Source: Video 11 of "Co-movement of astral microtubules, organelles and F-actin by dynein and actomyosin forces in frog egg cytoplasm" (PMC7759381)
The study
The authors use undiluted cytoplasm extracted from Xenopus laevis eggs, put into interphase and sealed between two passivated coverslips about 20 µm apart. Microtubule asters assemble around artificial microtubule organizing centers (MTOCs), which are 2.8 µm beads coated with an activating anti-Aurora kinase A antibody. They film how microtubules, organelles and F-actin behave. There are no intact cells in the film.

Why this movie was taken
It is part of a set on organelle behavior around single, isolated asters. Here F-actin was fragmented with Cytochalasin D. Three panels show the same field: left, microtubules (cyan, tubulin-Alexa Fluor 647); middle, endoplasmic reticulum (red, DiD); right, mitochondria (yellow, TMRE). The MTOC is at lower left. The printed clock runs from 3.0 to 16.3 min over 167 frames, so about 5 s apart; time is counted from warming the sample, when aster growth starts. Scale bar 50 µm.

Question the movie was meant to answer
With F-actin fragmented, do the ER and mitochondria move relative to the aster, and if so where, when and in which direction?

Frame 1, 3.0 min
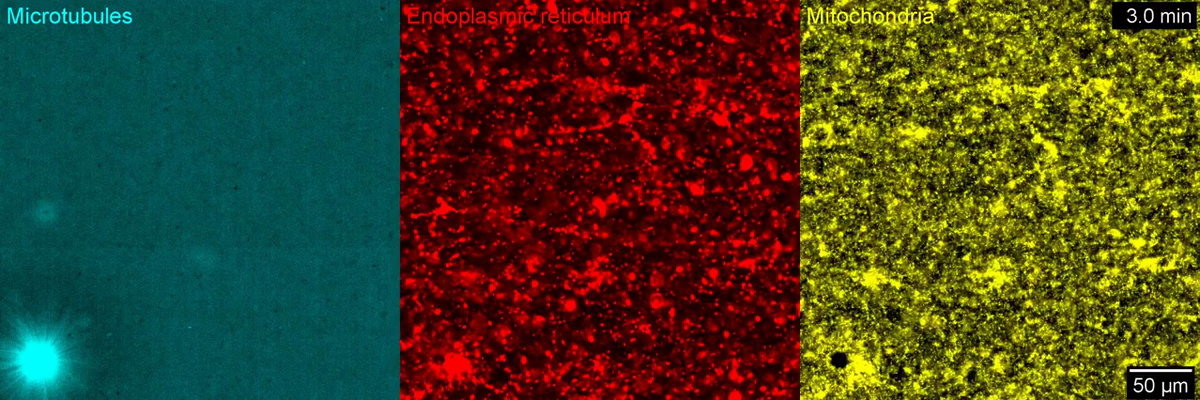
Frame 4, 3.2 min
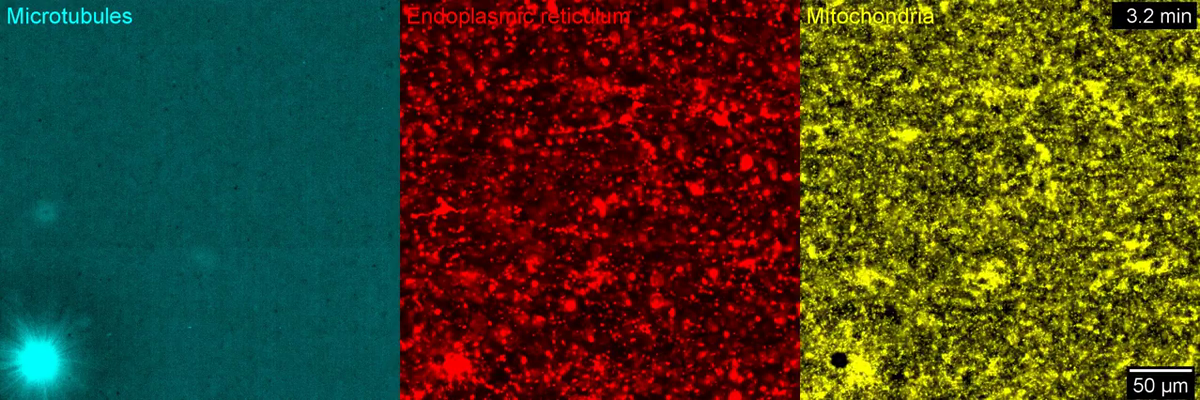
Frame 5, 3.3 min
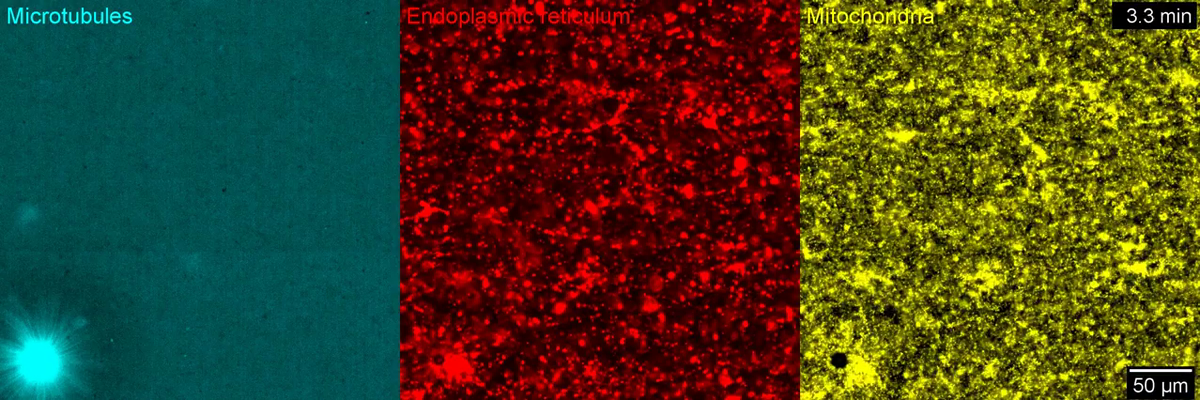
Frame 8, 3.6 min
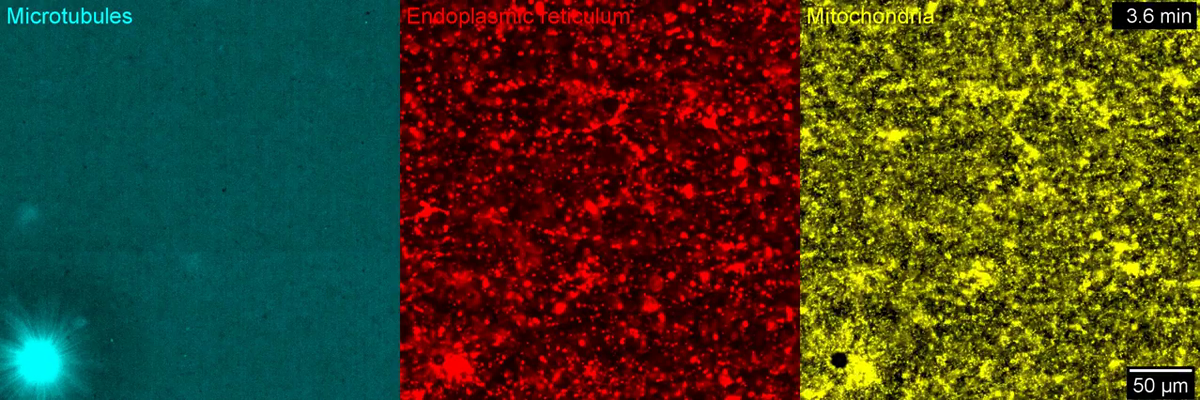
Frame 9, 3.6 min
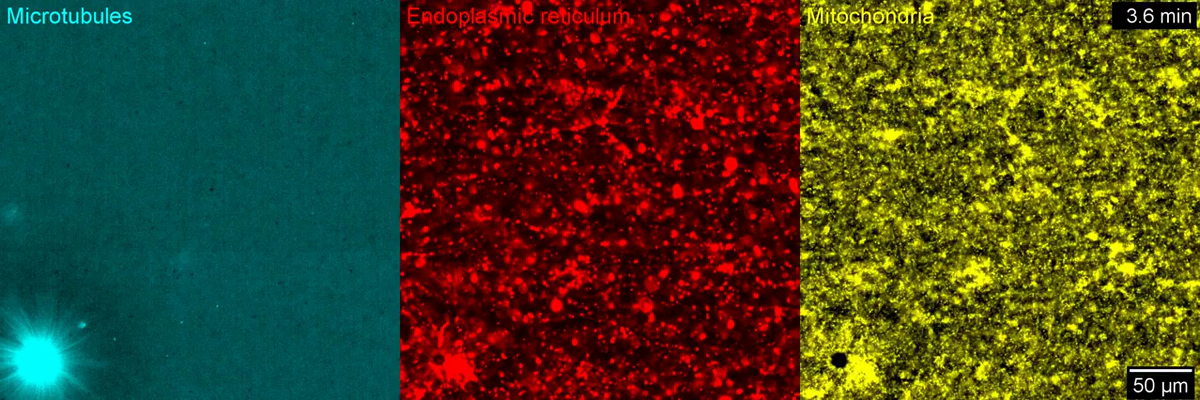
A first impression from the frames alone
A separate tubulin-rich patch drifts in with an organelle clump, and one aster ray grows into it and becomes the broadest. Frames: a faint tubulin patch present from the start drifts with the bulk flow within roughly 10-15 µm of a bright mitochondrial/ER clump. A ray reaches the patch at about 6.8-7.1 min. From about 7.5 min that ray has a wide, blunt, plume-like end and stays one of the strongest bundles. The mitochondrial clump at this site curls at 7.1 min, loses its outline at 7.6 min, and the ER there is combed into radial strands by 8.4 min. The notes treat these as separate events. Inference: the patch may be a self-organized microtubule-membrane assembly that the aster captures. It could add microtubules or minus ends to that ray, or bring pre-clustered motors that make its organelles easy to comb. Chance overlap of a defocused object with an ordinary thick ray is the main alternative.

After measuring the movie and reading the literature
Drifting tubulin spot meets an already thick ray
In one film a faint tubulin spot drifts beside an organelle clump and meets a growing microtubule aster, but the ray it touches was already the widest of seven before contact, and the spot had mostly faded by then.

First, what could not be tested: there is no EB1 channel or depth information, so the identity of the patch and the polarity of any microtubules in it stay unknown. Everything below rests on one event in one movie.

As an aster grows through drifting cytoplasm it overruns organelle clumps and occasional tubulin-bright specks. The first reader proposed that one speck, travelling with a clump, was captured and made one ray the broadest. The meeting is real; the consequence is not shown.

The patch is well above noise at frame 1 (excess 7148, null SD about 1000). It drifts from 158 to 118 µm from the MTOC, moving with the ER and mitochondria around it, and meets a ray's flank at about frames 46-50, to within about 20 s.

The ray was already the widest. On true microtubule acquisitions before contact it ranks first in width among seven rays at 6 of 6 radii between 55 and 105 µm. Its front arrives 13-25 µm wide at 65-105 µm before contact and 16.5-23 µm wide at 115-135 µm at or after contact, so the blunt plume was not created by the patch. Its prominence gain across contact is third or fourth of seven. The patch had meanwhile lost about four fifths of its integrated signal by frame 29.

Against this reading: beyond 115 µm the ray has no usable pre-contact value and is widest at 3 of 3 radii afterwards; an earlier time-averaged test at 105 µm did show widening; a bright blob lies in the ray at frames 57-65. A small outer effect is therefore not excluded.

ER combing leads in this sector, but sectors without a patch reach equal or higher alignment later or farther out. The paper already reports inward organelle transport at the growing edge, ER association of mitochondria, and more bundled microtubules with Cytochalasin D.

Among four other movies, one testable event exists. In Video 10 a brighter particle is overtaken and moves inward from 140 to about 69 µm; the sector it left shows no consistently strong ray (ranks 0.12-0.79). So 0 of 1 repeats.

Figure 7-figure supplement 1, Figures 6 and 7 and Figure 7-figure supplement 2 do not mark the patch. Acentrosomal asters and non-centrosomal nucleation are known in egg extract. I conclude, at about 85%, that shared drift brought a fading or defocused speck to a ray that was already thick; why that ray was thick is untested.

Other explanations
1. Microtubule/membrane assembly that the ray captures and that feeds it (first reader): about 5%. For: patch sits at high ER (82nd-99th) and mitochondrial (84th-98th) percentiles; widest beyond 115 µm after contact; combing leads there. Against: width precedes contact, signal mostly lost, ordinary gain. Needed tests that cannot be run: EB1 comets, depth.
2. Identity of the patch, within the main explanation, defocused particle: about 45%. For: widefield 20x in a ~20 µm chamber; ring-shaped second patch; particle near the MTOC sharpens (sigma 3.6 to 1.2 µm, peak 26 to 181); a round diffuse patch persists in Video 10. Against: integrated signal falls about 5-fold with flat peak; ER/mitochondria sharpness steady and no slip against organelles.
3. Identity, within the main explanation, fading spontaneous microtubule focus: about 30%. For: signal loss while the dark halo expands; the paper mentions spontaneous microtubules. Against: no filaments resolved.
4. Identity, within the main explanation, far-red dye bleed-through (DiD use in Methods; overlap with Alexa 647 is established knowledge): about 10%. Against: other bright ER granules give no such patch by eye.
Remaining 10%: something else.

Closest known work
Nearest: PMC7759381, the source (opened): same bundling, ER-mitochondria association and inward transport; the patch is not discussed.
PMC12516129 (opened at passages): centrosome-independent microtubule asters in Xenopus extract, ER imaged, centres fuse without dynein. Differs: they persist, arise at tens of minutes, and are not captured by an MTOC aster in the passages read.
PMC5207775 (opened at passages): non-centrosomal nucleation helps asters grow; distributed, not a captured patch.
PMC3360769 (opened at passages): theory of organelle capture by asters; no ray thickening.
PMC10881172 (search abstract only): RanGTP asters in M-phase extract.
Left as new: only an anecdotal patch-ray meeting, with no shown effect.

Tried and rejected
- Slip between patch and organelles as a sign of different depth: none; this does not prove equal depth.
- Global refocus: ER and mitochondrial sharpness steady.
- Half-aperture flux was unstable near the dark halo; replaced by plane-fitted annulus with random-site null.
- Gaussian track jumps onto the ray after about frame 48; not used.
- Five-ray, time-averaged width test mixed held frames; replaced by seven rays on true acquisitions. At 105 µm the two disagree before contact, as stated.
- Video 10: the first ray test used a hand-set centre; repeated on the bead. High ranks (0.91-0.97) occur where the particle or its tail is in the annulus.
- Radial-alignment method checked on the microtubule channel (about 0 rising to 0.7-0.9); ER values are noisy between sectors and have no error bars.

